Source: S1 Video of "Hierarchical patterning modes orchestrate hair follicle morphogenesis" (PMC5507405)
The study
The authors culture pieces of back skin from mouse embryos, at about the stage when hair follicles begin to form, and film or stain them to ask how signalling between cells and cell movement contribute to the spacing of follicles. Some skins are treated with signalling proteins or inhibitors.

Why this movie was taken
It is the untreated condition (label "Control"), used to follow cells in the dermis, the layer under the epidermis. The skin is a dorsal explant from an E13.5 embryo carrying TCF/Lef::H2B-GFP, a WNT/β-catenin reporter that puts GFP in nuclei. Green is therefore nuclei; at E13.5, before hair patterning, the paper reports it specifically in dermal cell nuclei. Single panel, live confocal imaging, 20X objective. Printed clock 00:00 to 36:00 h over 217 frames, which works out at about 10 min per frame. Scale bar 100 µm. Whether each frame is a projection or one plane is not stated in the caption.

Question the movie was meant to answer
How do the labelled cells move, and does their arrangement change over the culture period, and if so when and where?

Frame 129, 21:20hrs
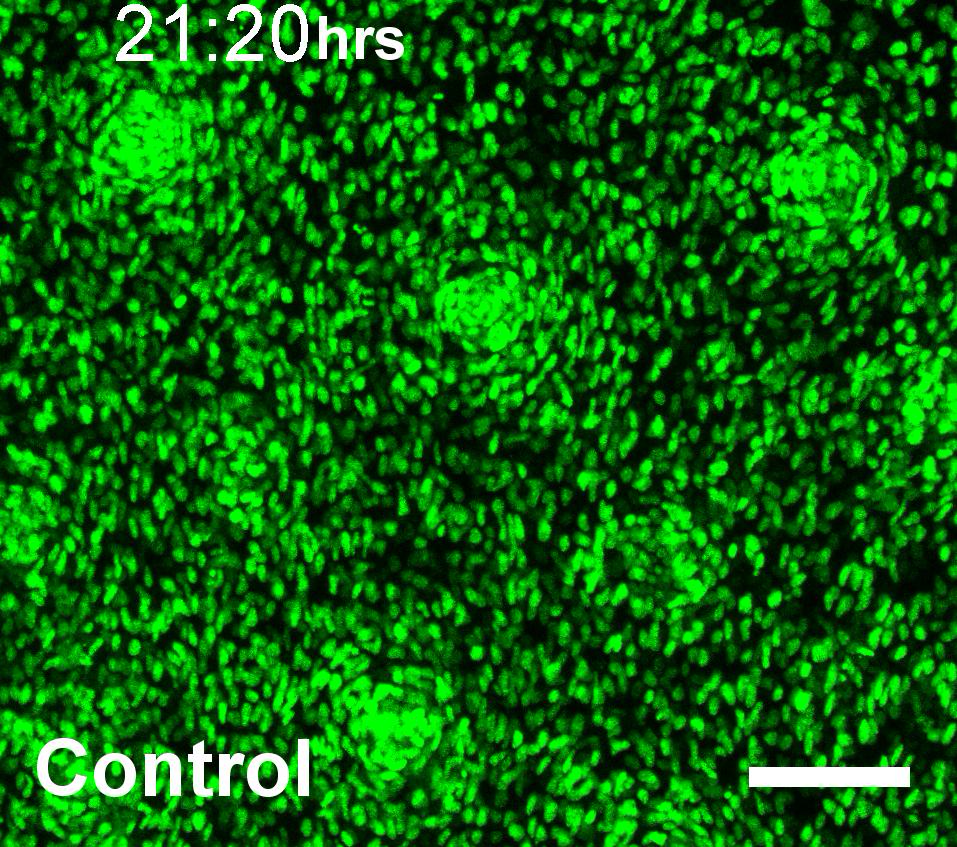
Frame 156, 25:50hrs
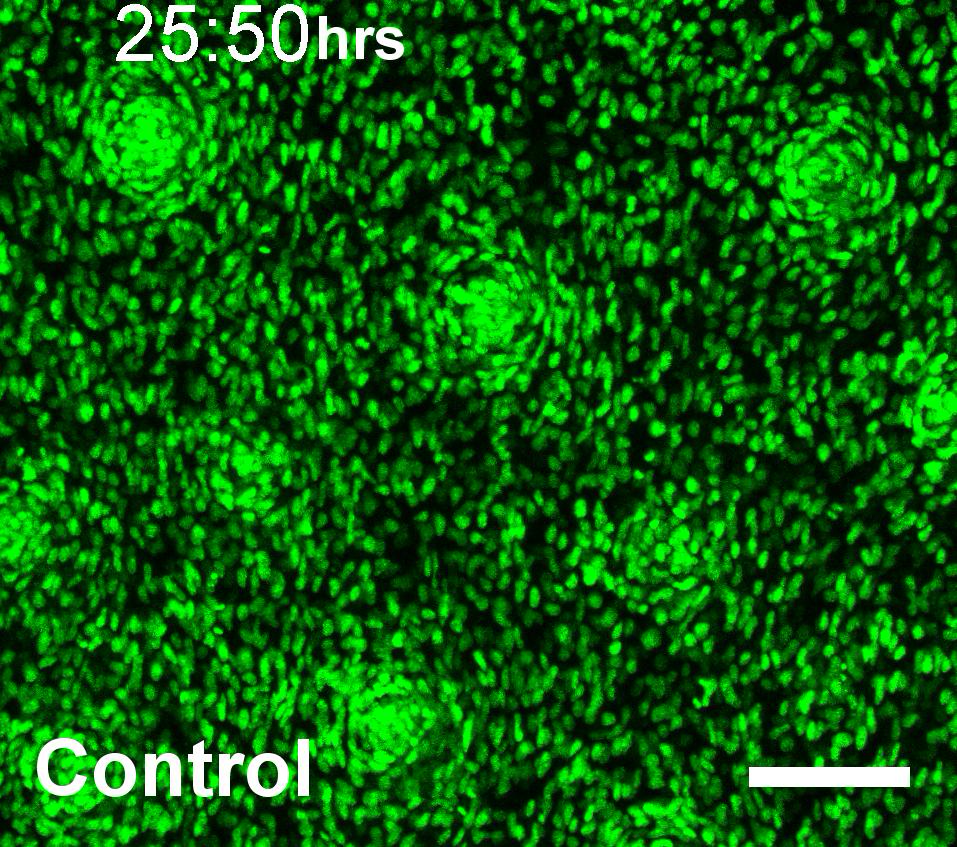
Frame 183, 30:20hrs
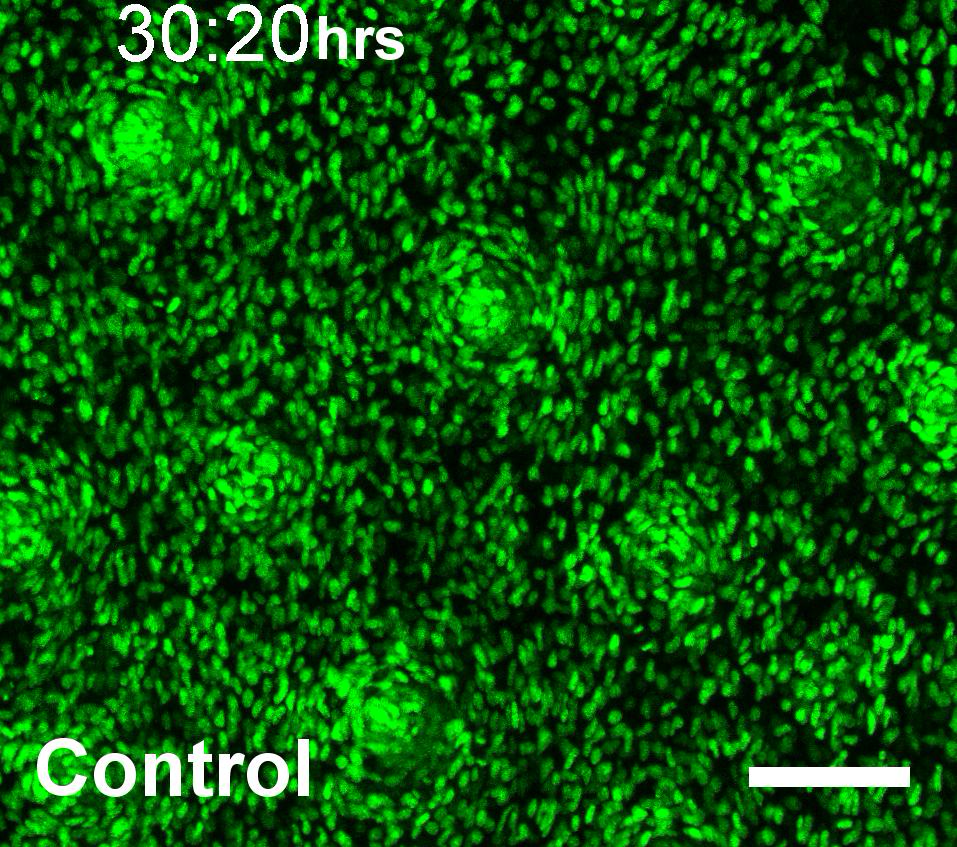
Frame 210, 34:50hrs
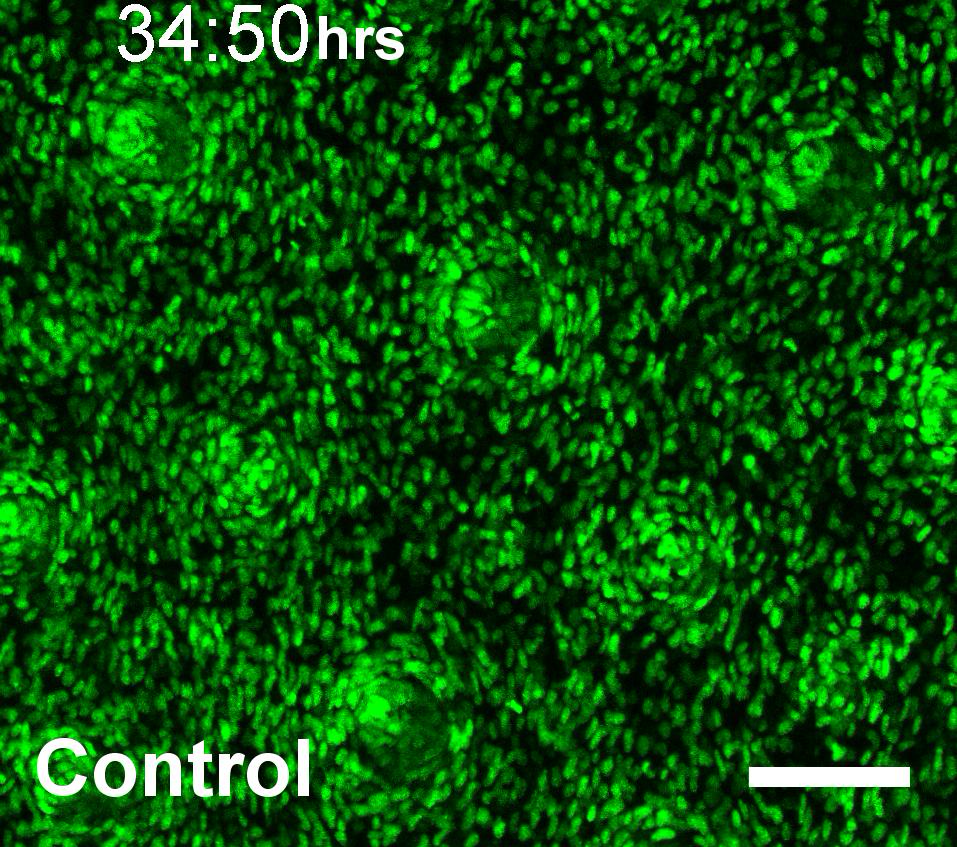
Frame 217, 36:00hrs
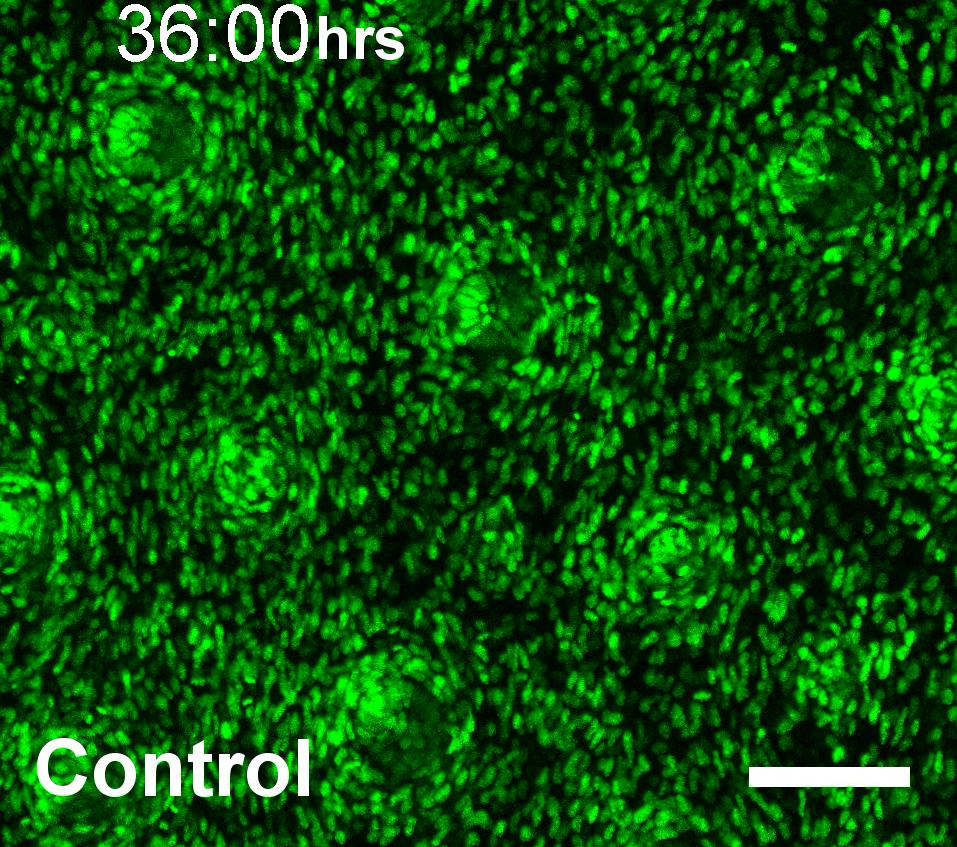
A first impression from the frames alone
Four condensates polarise in the same direction in isolated skin. Seen: a smooth dim area opens beside each bright core, always on about the same side (core toward upper left, dim area toward lower right), with elongated rim nuclei closing around it. A shared offset in four separate structures argues against random cell loss. Known: mouse follicles tilt under planar cell polarity. Inference: the dim areas are reporter-poor bud epithelium, so the polarity cue survives or acts in the explant for more than a day. A tilted focal plane is a rival explanation.

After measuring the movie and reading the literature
Four older cultured hair buds lean one way
In cultured mouse embryo skin, the four oldest of seven hair follicle clusters measured end up with their bright dermal core on the same side of a smooth, dim area, which matches the head-to-tail polarisation of young hair follicles that the paper already labels in a supplementary figure.

A hair bud does not grow straight down. In mouse back skin it leans, and the dermal cluster that becomes the papilla sits at its leading side. The question was whether the dim areas late in this control movie show that lean, and whether it is already reported.

Three tests that would settle identity and cause could not be run: no epithelial or condensate marker, no z-stack, and no stated body axis or mutant for this movie.

The observation holds. In 4 of 4 older structures the bright core ends on the image-left side of a smooth dim area bounded by curved nuclei; 0 of 3 younger condensates show this. The intensity dipoles of the four grow to 4.0-5.5 um within about 37 degrees of one another (R 0.97). Three exceed the 95th percentile of random discs and UL does not; the growth and shared direction carry the case. Cores shift 15-24 um in 3 of 4, and UR's by only 3.

Some measurements point the other way. Younger MR also shifts 14 um in the same direction without a dim area. The younger three have tiny dipoles but share a direction. The field looks sparser to the right from early on. Layer shear in the two-membrane mount is therefore not excluded here, although staggered opening, read by eye as about 22-28 h, argues against one common movement.

The dim area is evenly filled with weak signal, as a compact epithelial bud would be, and placode nuclei carry some GFP in this line. But a dim hole also appears in one aggregate of FGF9+LDN skin, whose epidermis the paper calls unpatterned, so dimness alone does not identify a bud.

Repetition is modest. The S4 control shows late cores offset in a shared direction (17 blobs, R 0.55, uncorrected p 0.006), but its earlier values fluctuate and LDN also gave p 0.02.

The source paper already reports the end state. S9 Fig A shows the same reporter and explant at 48 h with an anterior-posterior arrow beside this geometry, described as 'polarised from anterior to posterior'. Elsewhere, condensates occupy an anterior pocket in fixed skin (PMC6107334), explanted placodes polarise live (PMC10499026), and follicle polarity needs Celsr1 (PMC9878842).

So the reader saw a real and known event. Polarisation is well supported; bud identity and a PCP cue in this explant are inferred. What is left is a dermal-side time course from one explant, with a counterexample in its core shift.

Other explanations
Shear between skin layers, stage drift or mounting pressure: about 5%. For: skin was sandwiched between membranes; MR's centroid shifts the same way as the older cores. Against: opening times differ, and 3 of 3 younger condensates keep small dipoles. Field shift was <=0.2 px per interval from frame 121 to 217, but this does not test layer shear, and the movie may have been drift-corrected. Not excluded in S1.

Tilted focal plane: about 3%. For: the texture map shows darker gaps towards the right and upper right of the field, already at frame 101 (by eye), so some left-right difference exists. Against: random discs have no mean leftward offset; openings are staggered; a tilt large enough to separate core and bud should leave the dermis across 610 um (inference). No z-stack to test it.

Local cell death, bleaching or GFP loss: about 2%. Against: weak even fill, wrapping nuclei and core shift in 3 of 4. General dimming is real but not one-sided. The S5 hole shows that dim areas can arise otherwise.

Chance alignment is unlikely for four within about 37 deg, but discs were centred by eye after seeing the result.

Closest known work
Nearest: PMC5507405 (source, opened; S9 Fig). Same reporter, explant stage and geometry, A-P labelled, fixed 48 h. Differs: no time course or direction measurement.

PMC10499026 (passages opened): live imaging of E15.5 back-skin explants; symmetric placodes rearrange with polarity over about 17 h, and this reverses in rosette posterior placodes (7 of 9). Same: polarity acts in isolated skin. Differs: epithelial labels, older explants, no dermal reporter.

PMC6107334 (passages opened): stage IV placodes have an anterior pocket where dermal condensate cells reside. Same: anterior core position. Differs: that position is shown in fixed tissue; the E13.75 explant film (13 h) is about condensate assembly.

PMC9878842 (passages opened): wild-type follicles grow anteriorly, over 90% unpolarised in Celsr1 nulls. Supports PCP cause generally; no dermal movie.

PMC6065250 (Cetera 2018): not available, not read.

Left as new: only the dermal-side timing and core shift in S1.

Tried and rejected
Low-CV segmentation failed to isolate the dim areas; it merged them with the saturated core. First drift estimate locked to the static text, repeated on a text-free crop that still includes condensates: 4.4 px in the first 10 h, <=0.2 px per interval after frame 121. Core-centroid tracking is unreliable for UR and for MR before it is compact.

S4: 2.5 um per pixel, compressed, hazy; no random-position null was run. Control R fluctuated over time (0.50, 0.17, 0.21, 0.29, 0.57, 0.55) and LDN also reached p 0.02, in the opposite image direction, so no onset time or treatment difference is claimed. The S5 dim hole was seen but not measured.

